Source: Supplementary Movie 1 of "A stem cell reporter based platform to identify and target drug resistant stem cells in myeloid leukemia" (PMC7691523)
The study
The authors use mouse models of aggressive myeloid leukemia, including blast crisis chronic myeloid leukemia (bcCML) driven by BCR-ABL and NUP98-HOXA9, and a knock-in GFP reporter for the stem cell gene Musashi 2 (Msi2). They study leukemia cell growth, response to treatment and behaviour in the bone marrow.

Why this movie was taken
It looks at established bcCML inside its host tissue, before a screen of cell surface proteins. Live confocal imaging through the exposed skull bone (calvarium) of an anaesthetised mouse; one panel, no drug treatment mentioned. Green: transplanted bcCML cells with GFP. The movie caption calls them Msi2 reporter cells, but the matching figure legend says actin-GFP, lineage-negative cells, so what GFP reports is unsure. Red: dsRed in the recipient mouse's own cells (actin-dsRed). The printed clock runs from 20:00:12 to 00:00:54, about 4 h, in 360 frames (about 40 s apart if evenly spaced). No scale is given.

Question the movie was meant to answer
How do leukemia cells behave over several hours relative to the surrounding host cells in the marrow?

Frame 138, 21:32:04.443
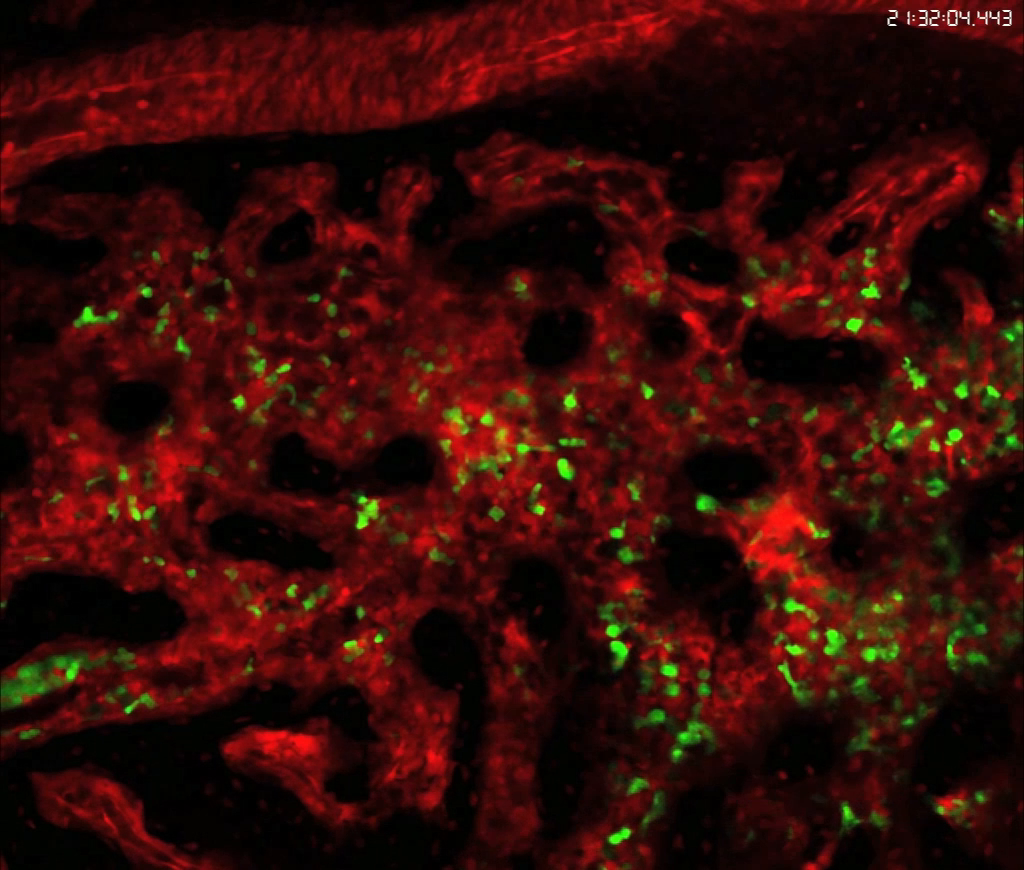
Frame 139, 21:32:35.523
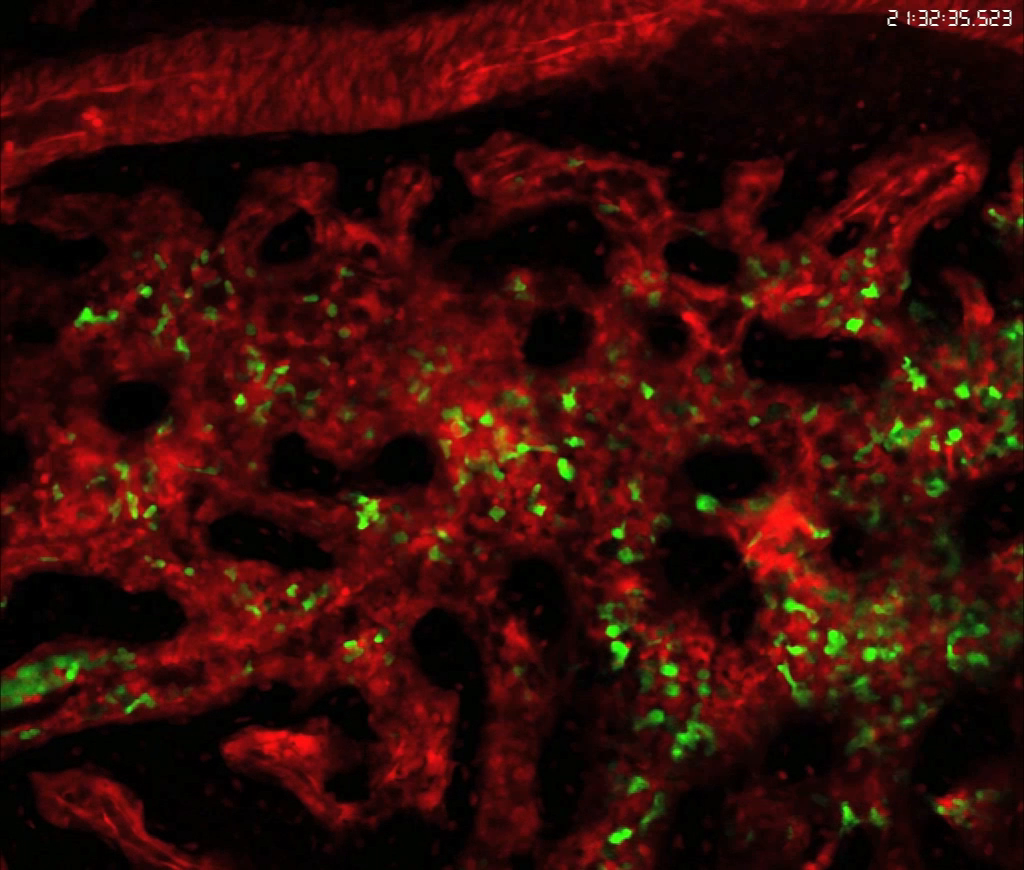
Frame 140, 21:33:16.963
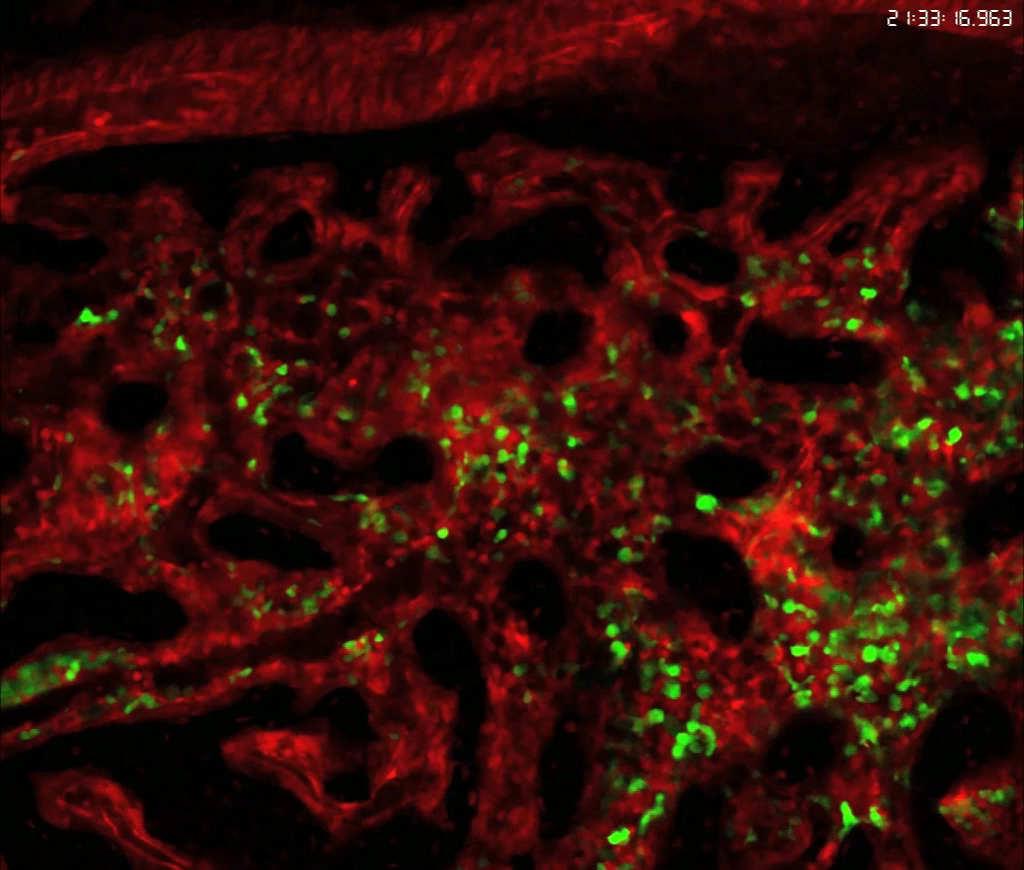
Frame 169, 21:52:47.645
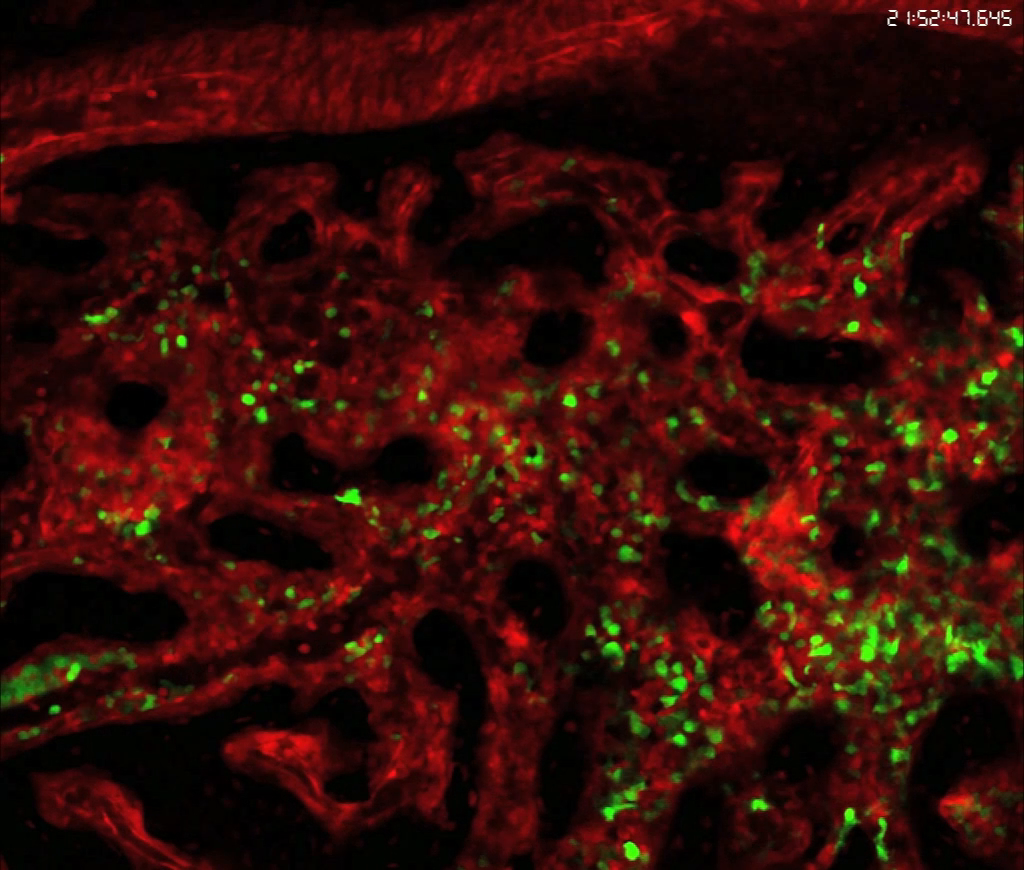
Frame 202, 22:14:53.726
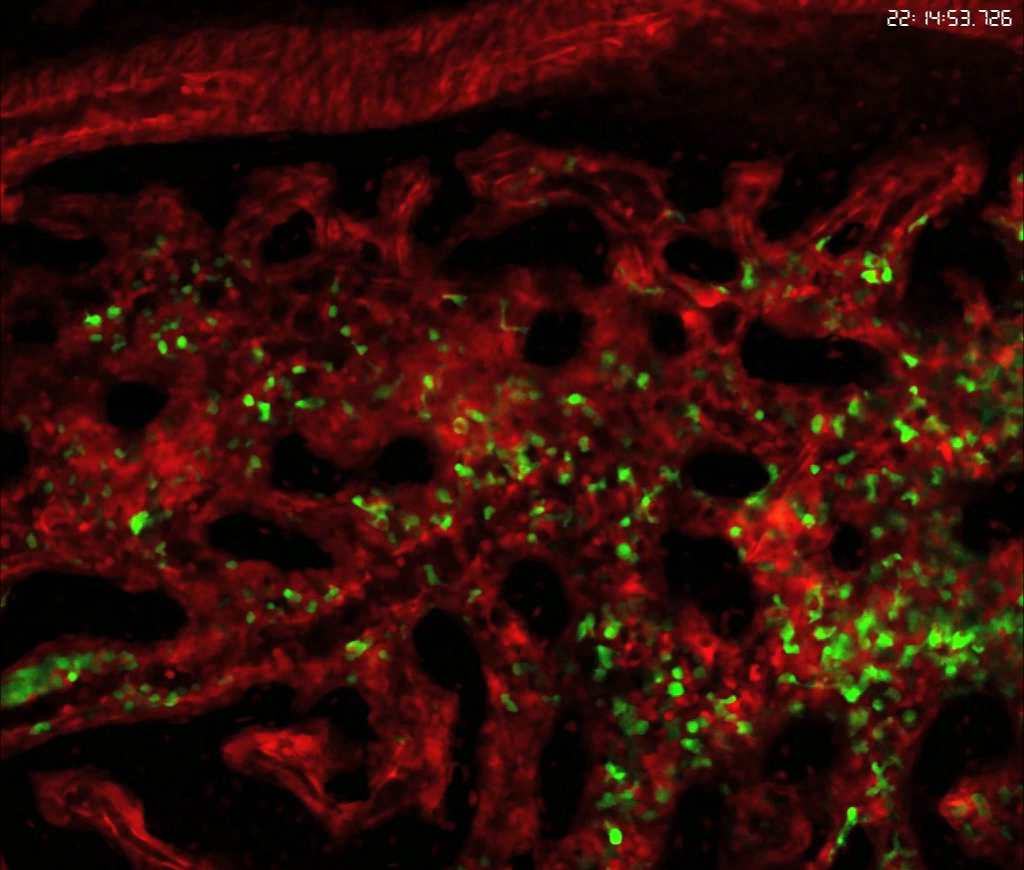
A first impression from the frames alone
Leukemia cells appear late in a probable vessel, then adhere and crawl in both directions. Seen: the slit holds no recognisable GFP cell for roughly the first 85 min. GFP cells then show for single frames, and from about frame 226 some stay on the wall for many minutes, stretch, creep and turn back while dsRed bodies change place around them. Known: leukocytes arrest and crawl on activated endothelium, and crawling can run against flow. Inference: circulating blasts are being captured by a wall that became more adhesive, perhaps through cytokines from the leukemia or through irritation by hours of imaging. The background does not explain the late onset. A small change in depth that brought the lumen into view is the main rival.

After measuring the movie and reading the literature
Host and leukemia cells line vessel wall late
In one movie, about 85–90 minutes into live skull imaging, a probable blood vessel that had shown almost no cells came to hold many host cells along its walls, with a smaller number of GFP-labelled leukemia-graft cells, a few of which later stayed and crawled back and forth; the cause was not tested, and white-cell recruitment after surgery or long imaging is the likeliest reading.

First, what could not be tested. There is no plasma dye, fast flow recording, adhesion blockade or unexposed region. That the slit is a vessel, that its wall became stickier, and why, are inferences from one slit in one movie.

In a leukemic mouse, host white cells and graft-derived cells travel in the same blood, so a wall that becomes sticky should catch both. The slit lies in a cross-striated host band above the marrow. Before frame 129, about 86 min, only 2 single-frame GFP detections appear there (frames 74, 122). Of 12 GFP tracks lasting at least 10 frames, 10 start at frame 226 or later, and 4 of the 12 move appreciably both ways. The first reader's description holds with those limits: crawling both ways is a minority behaviour.

What that reader underplayed is the host. Round dsRed bodies go from 0.2-0.9 per frame to 5.6 in frames 141-160 and 8-10 later, while solid wall stays near zero until frame 240. They lie near both walls and most are displaced within one 40 s frame. That fits rolling better than static content, but slowed flow remains possible.

Focus was the main threat. The plane drifts and is reset between frames 139 and 140. Frames 75-92 nearly match 140-157 (wall correlation 0.978, lumen 0.942), yet lumen variability rises from 3.9 to 9.4 and wall variability does not rise. Red bodies also increase at 135-137, before the reset. The match is imperfect, since brightness falls slightly, and later drift weakens the late GFP counts.

Several measurements limit the story. Lumen counts creep up a little beforehand. Only 1 of 4 other channels rises sharply and lastingly at the same time, and it was never empty and later returns to baseline; others rise gradually, late or only briefly. This is not a demonstrated field-wide event.

The scalp was removed and the bone surface abraded before hours of imaging, so procedure-driven inflammation is my preferred cause. It is untested, and in a brain-trauma study sham-operated mice showed no added interaction and arterioles almost none. Because host cells change too, leukemia-specific capture is unsupported. One cell passes beyond the upper wall line, but a single plane cannot separate exit from crawling on the roof. Whether GFP marks blasts is unsettled.

In the passages searched, the paper, Figs. 2 and 6 and the supplement do not report this. Adhering and crawling host cells and adherent AML clusters are known (PMC5766835). What remains is a within-session onset shared by host and graft cells: real, seen once, probably ordinary, and a caution about late frames in long sessions.

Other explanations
1. Flow slowed, so that cells formerly too fast to image became visible: about 25%, not excluded. For: round unsmeared bodies, hours of anaesthesia, fairly abrupt onset. Against: bodies sit near the walls rather than mid-lumen and most are displaced each frame, so the content is not static.

2. Not a blood vessel (perivascular, lymphatic or suture space): about 10%. One GFP cell moves across and beyond the bright upper line (frames 266-320); that could also be passage through a wall or crawling on an out-of-plane roof.

3. Focus change as the whole cause: about 5%. For: real drift, refocus at 139/140, and small brightness differences between the matched planes. Against: the dark slit is visible from frame 1, the planes match at 0.978 for the wall, and bodies increase at 135-137, before the refocus. Drift does weaken the late GFP counts.

4. More circulating host and leukemia cells: about 5%. For: a general rise in red spots in 2 of 4 other channels (left edge sharply, lower tube gradually). Against: different time courses; does not explain staying and crawling.

Separate and open: GFP cells may be graft-derived normal or differentiated myeloid cells rather than blasts; caption and legend disagree on the reporter.

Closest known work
Nearest: PMC5766835 (opened in passages). Calvarial and spleen intravital imaging in MLL-AF9 AML: more healthy host cells adhere (static or crawling; examples from spleen) and transmigrate, and AML clusters stick inside vessels and compromise flow. Same: host and leukemia cells on the vessel wall. Differs: compares diseased with control mice. What is left as new is only the within-session onset in one large skull vessel, with host and GFP cells together.

PMC3610295 (opened in passages): after brain trauma, rolling in pial venules within 1-2 h, firm adhesion after about 4 h; sham unchanged; arterioles almost none. Same: rolling then adhesion over hours. Differs: trauma, no leukemia; sham and arterioles speak against surgery alone and against this vessel being an artery.

PMC6446728 (passages): AML migration and AMD3100 mobilisation; no late capture in the passages returned.
PMC7184728 (one passage; abstract): AML blasts raise endothelial E-selectin; no matching observation found.
PMC5595162 (passages): imaging meninges through thinned skull; no imaging-induced onset in the passages returned.
PMC6770432 (not opened): blasts bind endothelial selectins.

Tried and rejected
Rejected or made unlikely: pure focus change (matched-plane test); detector noise (wall and bone controls near zero); lateral drift (under 2 px); leukemia-specific effect (dsRed bodies change too); static content (low persistence). Not rejected: slowed flow. A field-wide synchronous onset was tested and failed: only 1 of 4 other channels has a sharp lasting rise at that time. A first whole-field analysis returned nothing and was replaced by region counts. Movement beyond the upper wall cannot be resolved in a single plane. Searches listed no paper describing this onset.

